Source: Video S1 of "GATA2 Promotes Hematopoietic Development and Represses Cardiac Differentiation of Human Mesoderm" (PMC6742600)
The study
The authors overexpress the transcription factor GATA2 with doxycycline, or knock it out with CRISPR/Cas9, in human induced pluripotent stem cells (hiPSCs), and test how this affects blood and cardiac differentiation.

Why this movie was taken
As a functional readout of cardiac differentiation. It should show knockout clone CL14 (biallelic mutations in GATA2 exon 2), differentiated as a monolayer with modulators of canonical Wnt signalling in a 20-day protocol. Single panel, apparently transmitted light (phase-contrast-like), with no fluorescent marker; colour tints carry no information. The day filmed, frame interval, playback speed and scale are not given. Dark corners and tint differ between first and last frames, so shifts of the whole image may come from the camera.

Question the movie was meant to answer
Do cells in this culture show spontaneous contractile movement or not, and if so, where and with what rhythm?

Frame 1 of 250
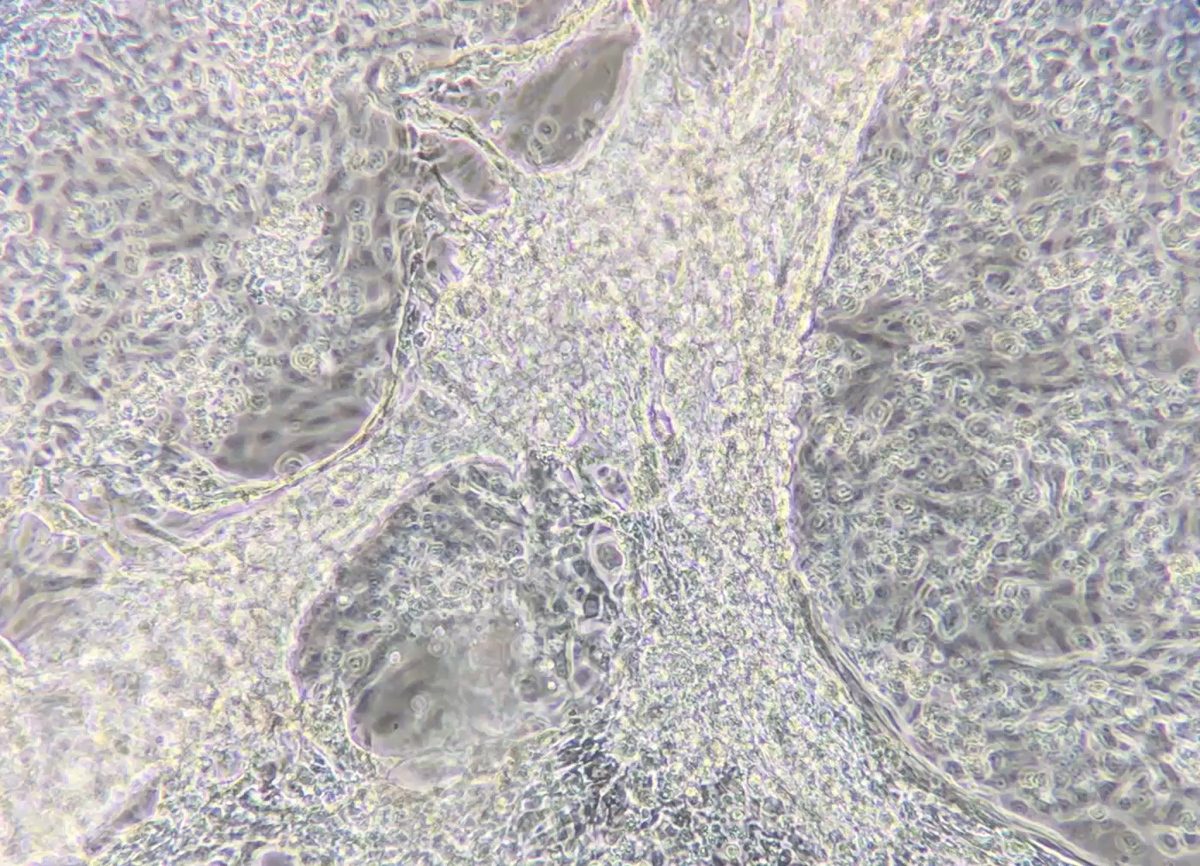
The culture is a sheet of human iPSC descendants that has reorganised into thick, branching cords and thinner areas between them. In the standard version of this protocol, activating Wnt pushes pluripotent cells into mesoderm, and blocking it later steers part of that mesoderm toward heart muscle. In such cultures, cardiomyocytes build sarcomeres, fire spontaneously and pass the impulse through gap junctions, so each calcium rise shortens a connected patch together, while fibroblast-like and other non-muscle cells may be pulled along passively. GATA2 is best known as a regulator of blood and endothelial fates; the movie tests whether cells presumed to lack it can still make working muscle.

Here tightly packed cells, probably several layers deep, form a broad central cord that branches around a rounded pocket of thinner tissue. Flatter, looser cells, some elongated and some rounded, fill the flanking areas. The cord's smooth, curved edges, with elongated cells aligned along the lower flank, suggest that the tissue has condensed under tension, though slow non-muscle actomyosin pull could do this too. Without a marker, neither cord nor flanks can be called cardiac, and one still frame cannot show beating. The test is whether tissue shortens and relaxes repeatedly, with neighbouring regions moving differently rather than the whole image shifting.

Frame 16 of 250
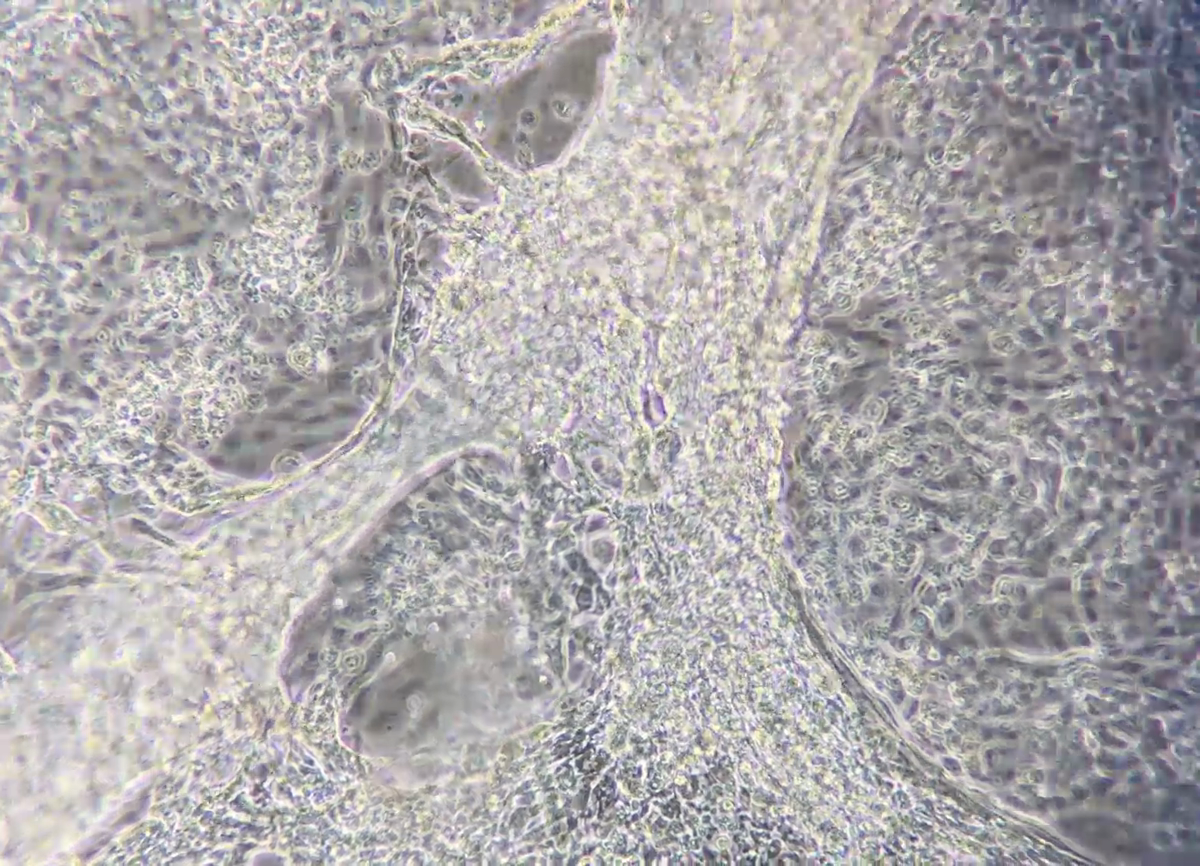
The cord is contracting in sequence, first in its upper middle and then in the branch that passes outside the rounded pocket. The upper-middle cord loses about 7% of its area, drawing the neck above the pocket and the lower cord beside it upward. The lower cord meanwhile lengthens slightly, as if it had shortened before the film began and is now being restretched. In the last few frames that branch is pulled quickly away from the neck, toward the opposite flank, and starts to shrink. Cells in both flanks stay almost exactly in place relative to one another, so camera drift cannot explain this; the darkening at one side is optical.

Local shortening that passes from one region to the next fits electrically coupled muscle cells, probably cardiomyocytes, in which a calcium rise engages crossbridges and gap junctions hand excitation to neighbours. A shrinking area marks where tissue is shortening, whereas the neck and lower cord move mainly because they are pulled. Slow non-muscle actomyosin remains possible until the same movement reverses and returns, so rhythm is not yet shown.

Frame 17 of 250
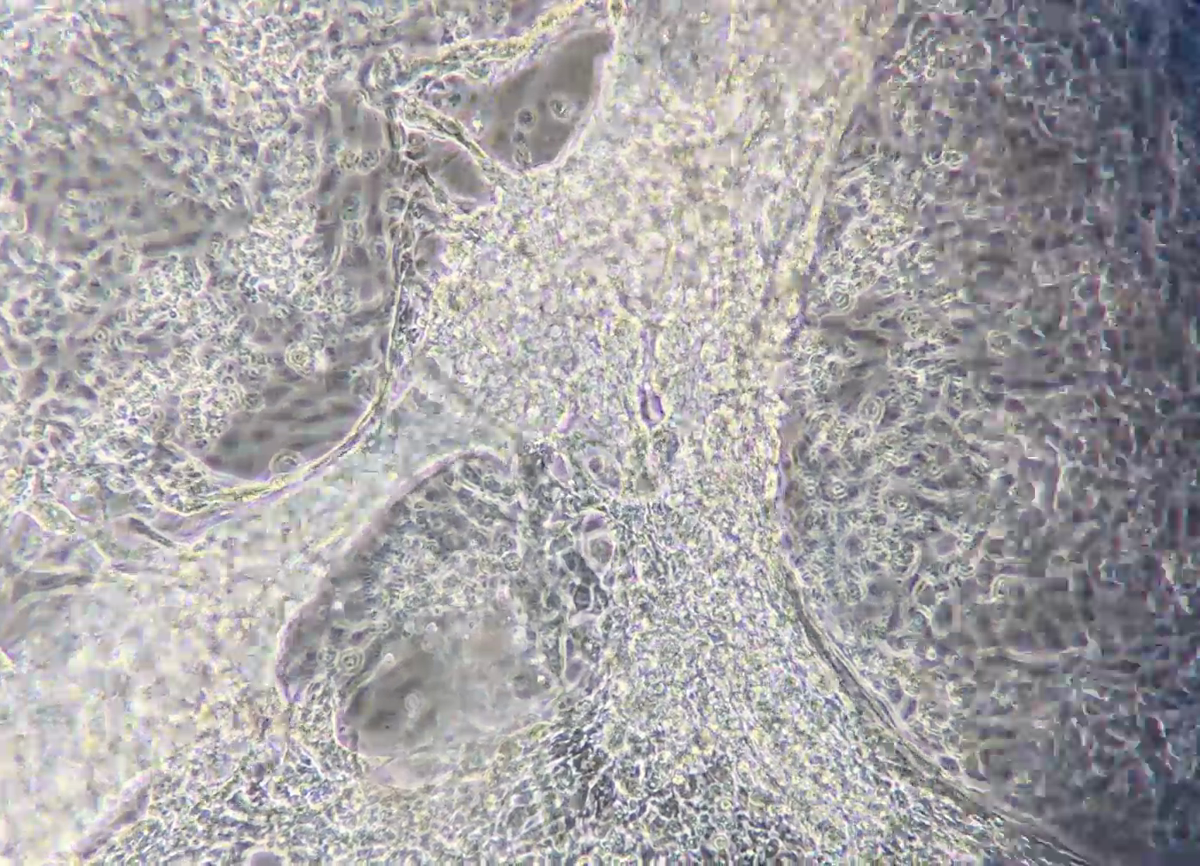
The branch outside the rounded pocket is still shortening, and in this single step it moves a little farther from the neck. The neck follows by less, while the lower cord and its border with the broad flank hardly move. Most of the shift visible across the whole field is shared by both flanks and is dish or camera movement, so it is no contraction of the border or of the elongated cells lining it.

This fits a pull that is centred on the branch and passed along the tissue to the neck, as expected if muscle cells there are still in the rising phase of a contraction. The scrambled texture in the outer broad flank is video compression and says nothing about those cells. The faint oblique line across the neck lies where the tissue has been bunched up and may be a fold. One step cannot show recoil or rhythm.

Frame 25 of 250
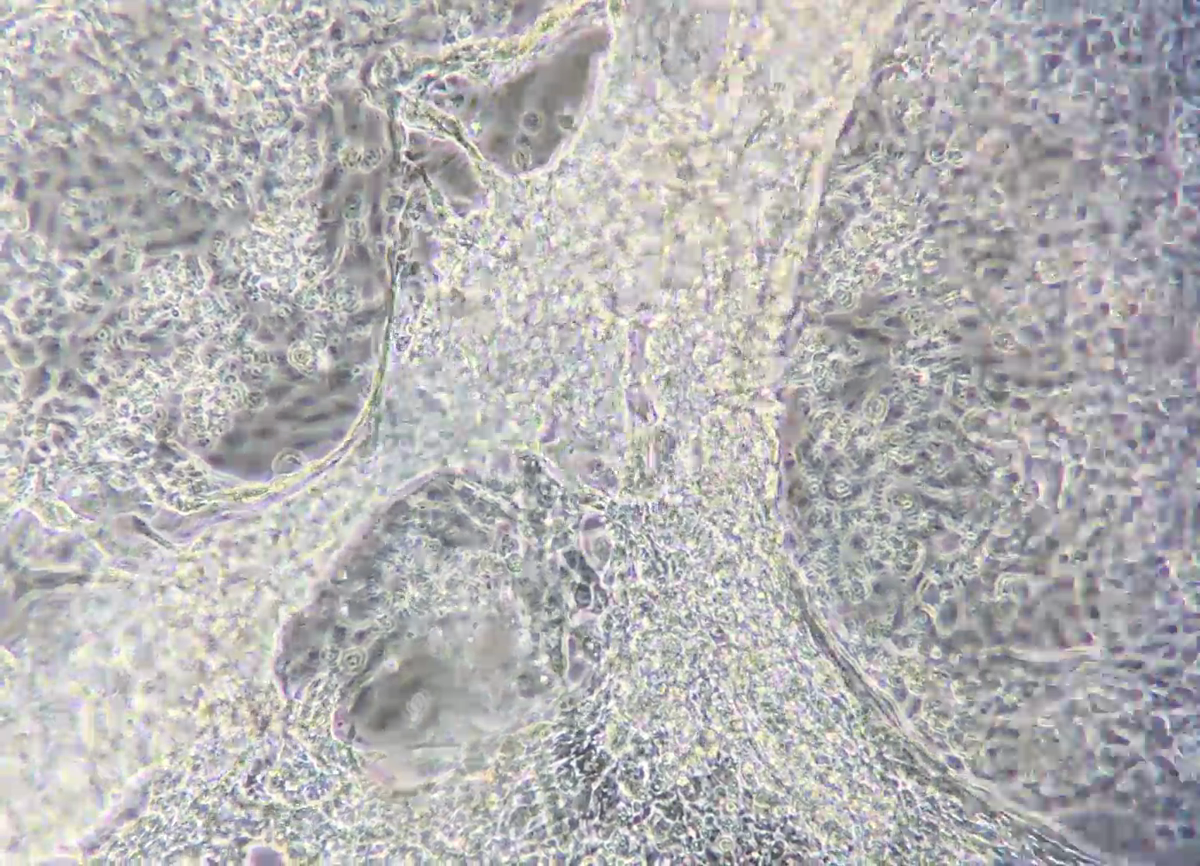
The branch outside the rounded pocket continues its quick contraction and drags the neck strongly toward the opposite flank. It loses about another 6% of its area, and the neck travels farther than any other part of the cord. The upper cord follows by about half as much and the lower cord barely moves. Cells in both flanks keep their places, so this is strong local strain.

The upper-middle cord, which had shortened earlier, now widens again while the branch shortens. The simplest reading is that its muscle cells are relaxing, with calcium being cleared and crossbridges releasing, as cells in the branch take their turn to pull. That handover from one region to the next is hard to explain by steady actomyosin tension. The oblique line fades as the neck is stretched, which suits a fold of bunched tissue being pulled flat. The active tissue is therefore probably in the branch or just beyond it, but a repeated cycle has not yet been seen.

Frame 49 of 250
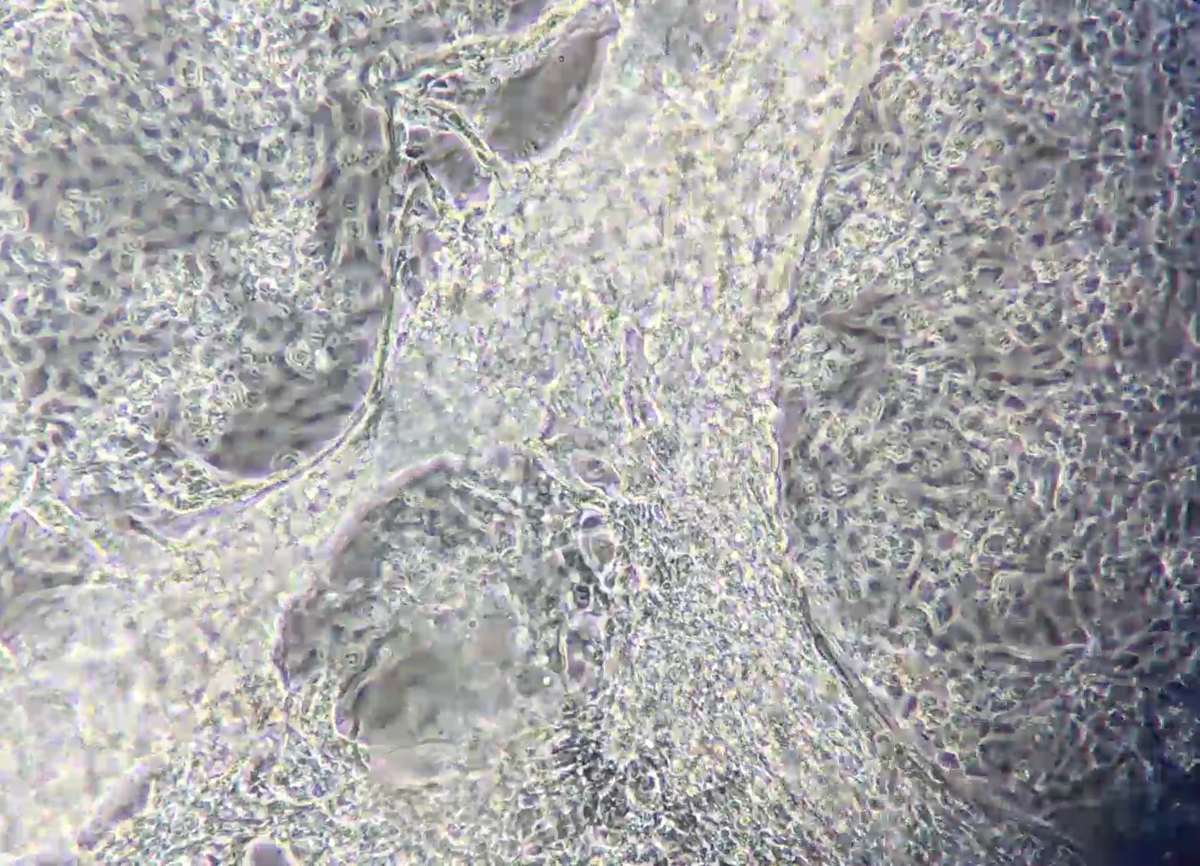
The cord completes its pull toward the opposite flank and then relaxes, giving the first clear reversal. The neck reaches its farthest point around frame 36, displaced by about a tenth of the cord's width. It then drifts back more slowly, recovering a little over a third of that distance by the end. The branch outside the rounded pocket stops shrinking at about the same time and begins to regain area. The lower cord keeps lengthening throughout, and its border with the broad flank ends farther out toward that flank.

A quick pull followed by a slower, smooth return fits muscle cells shortening on a calcium rise and then relaxing as calcium is removed, while stretched matrix and anchored neighbours restore the tissue's length. Flank cells hold still relative to one another throughout, so the reversal belongs to the cord. Non-muscle tension would not readily reverse this way. Contractile movement is now well supported, although one pull and return does not yet give a rhythm.

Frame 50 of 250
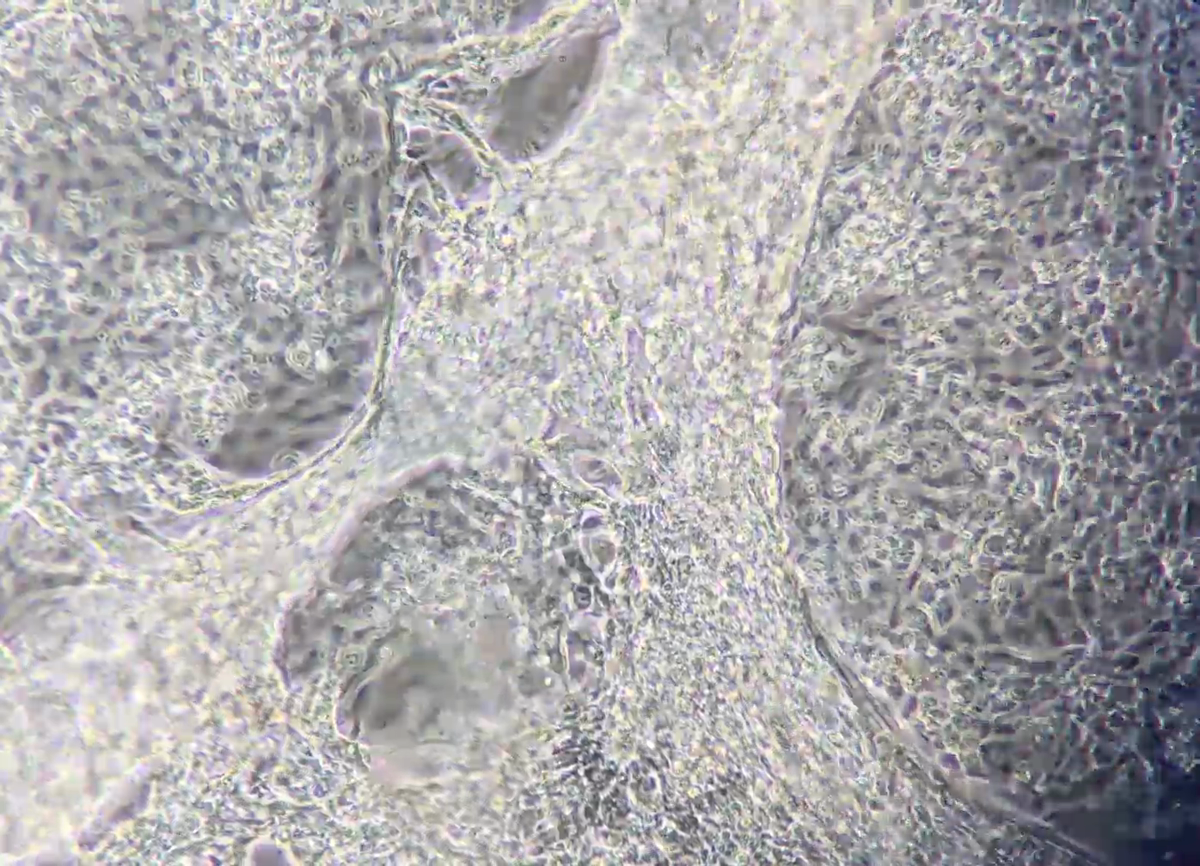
The cord continues its slow return over this single step. The neck, lower cord and upper cord each move slightly toward the broad flank, while flank cells stay in place once the small shared shift is removed. The movement is close to the limit of what the eye can follow, but it has the same direction as the return just before, so the tissue is relaxing and not holding tension.

Relaxation that is slower than the pull is expected if calcium is being cleared gradually and stretched, anchored tissue supplies the restoring force. The lower cord is by now well stretched. The small texture changes in the flank are compression, not cell movement.

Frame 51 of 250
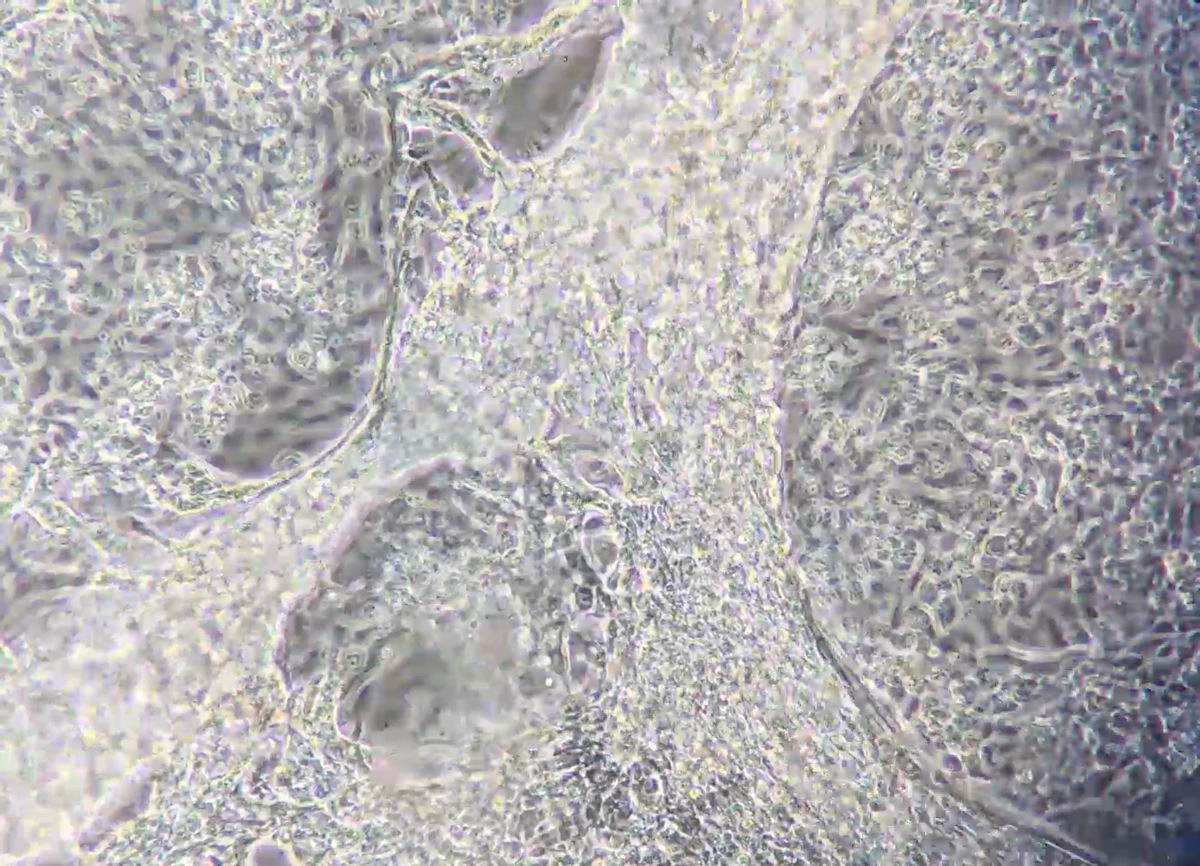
Most of the cord is nearly still in this step, but its lowest part beside the broad flank is drawn slightly along the cord, away from the neck and toward the lower end of the field. The lower cord has now reached its most stretched state. A pull that begins at this end would suggest that the next contraction is starting there or just outside the field, although one small step is weak evidence.

If so, the cord is passing from relaxation to renewed excitation, as in spontaneously active muscle cells whose membranes drift back to threshold or are triggered by an earlier-firing neighbour. The shared outward shift of the rounded cells and bright streak is dish or camera movement. The flank's sharper outlines come from the video refreshing and not from cells changing shape.

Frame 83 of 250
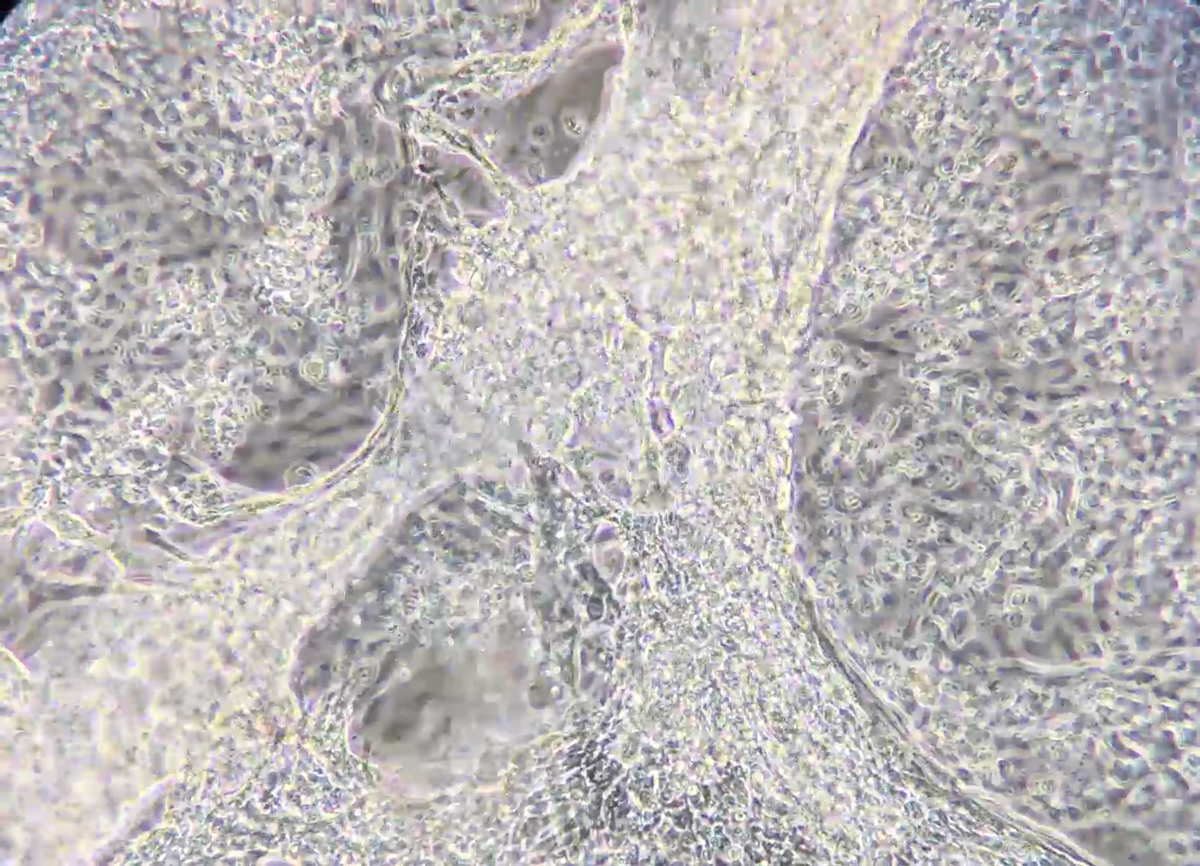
A wave of contraction now sweeps through the whole cord. The lower cord shortens first, losing about 11% of its area within some ten frames and pulling the tissue beside the rounded pocket and then the neck down toward it. Within a few frames the neck shortens in turn, then the upper-middle cord. As each later region pulls, the lower cord recoils and the neck is jerked back upward. Finally the branch outside the pocket is pulled sharply toward the opposite flank, just as it was about 63 frames earlier. Flank cells share only a dish or camera drift.

Shortening that travels in order fits excitation passed between coupled muscle cells, each region engaging crossbridges as the wave arrives; cardiomyocytes are the likely candidates in this protocol. Where the neck bunches, the pocket's rim changes shape and an oblique fold appears. The return of the same branch movement is the first evidence of a repeating beat. The wave seems to enter from the lower end, so its pacemaking site may lie there or beyond the field.

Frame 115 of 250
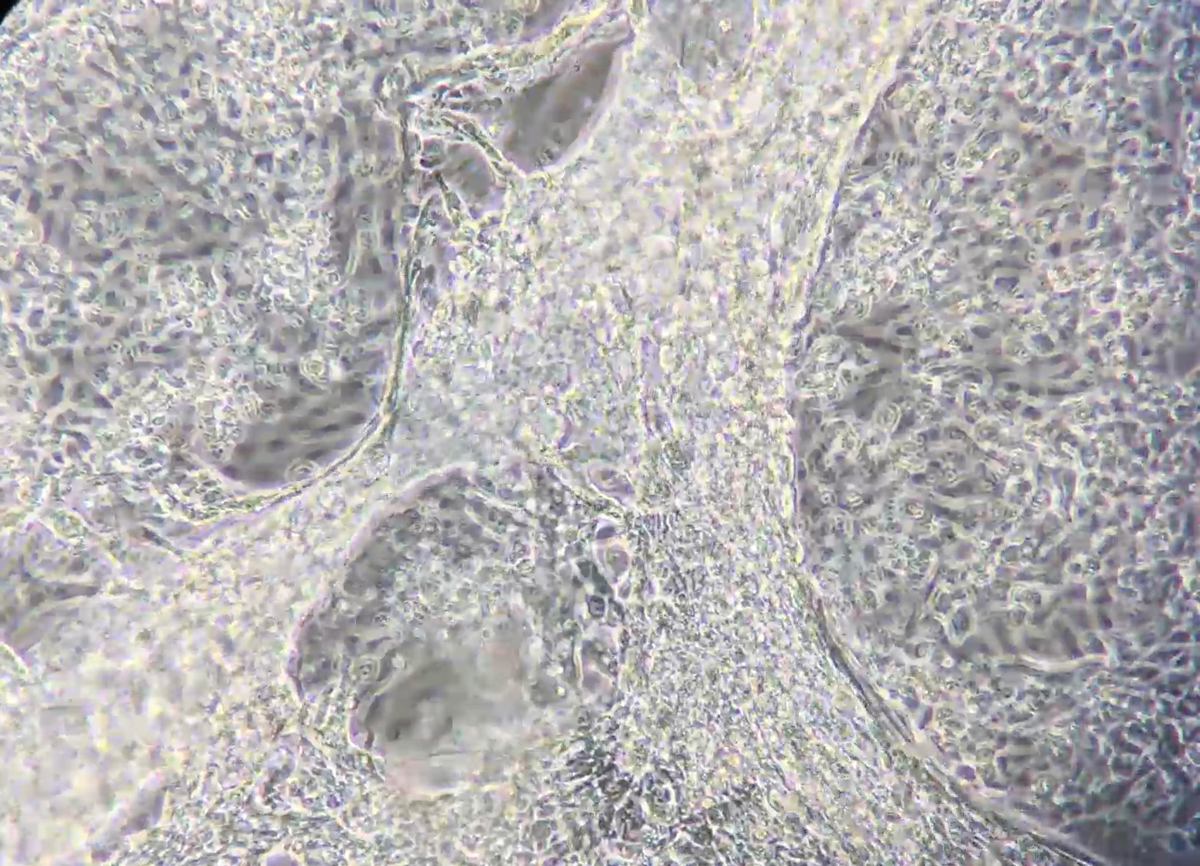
The cord finishes one pull and relaxes, repeating the sequence of the previous cycle. During the first half, the branch outside the rounded pocket goes on shortening and draws the neck toward the opposite flank until about frame 99, some 63 frames after its earlier extreme. The neck then drifts back toward the broad flank, recovering around 40% of the distance, while the branch regains area and the lower cord is slowly stretched. The fold at the neck opens as this tissue is pulled flat, which smooths the pocket's rim.

By the end the tissue is almost superimposable on its state one cycle before, after allowing for camera drift. Such a faithful return fits muscle cells clearing calcium and being re-lengthened by elastic surroundings, with no lasting remodelling. Flank cells stay still. Two turning points at this spacing support a regular beat, although its rate in seconds cannot be given because the frame interval is unknown.

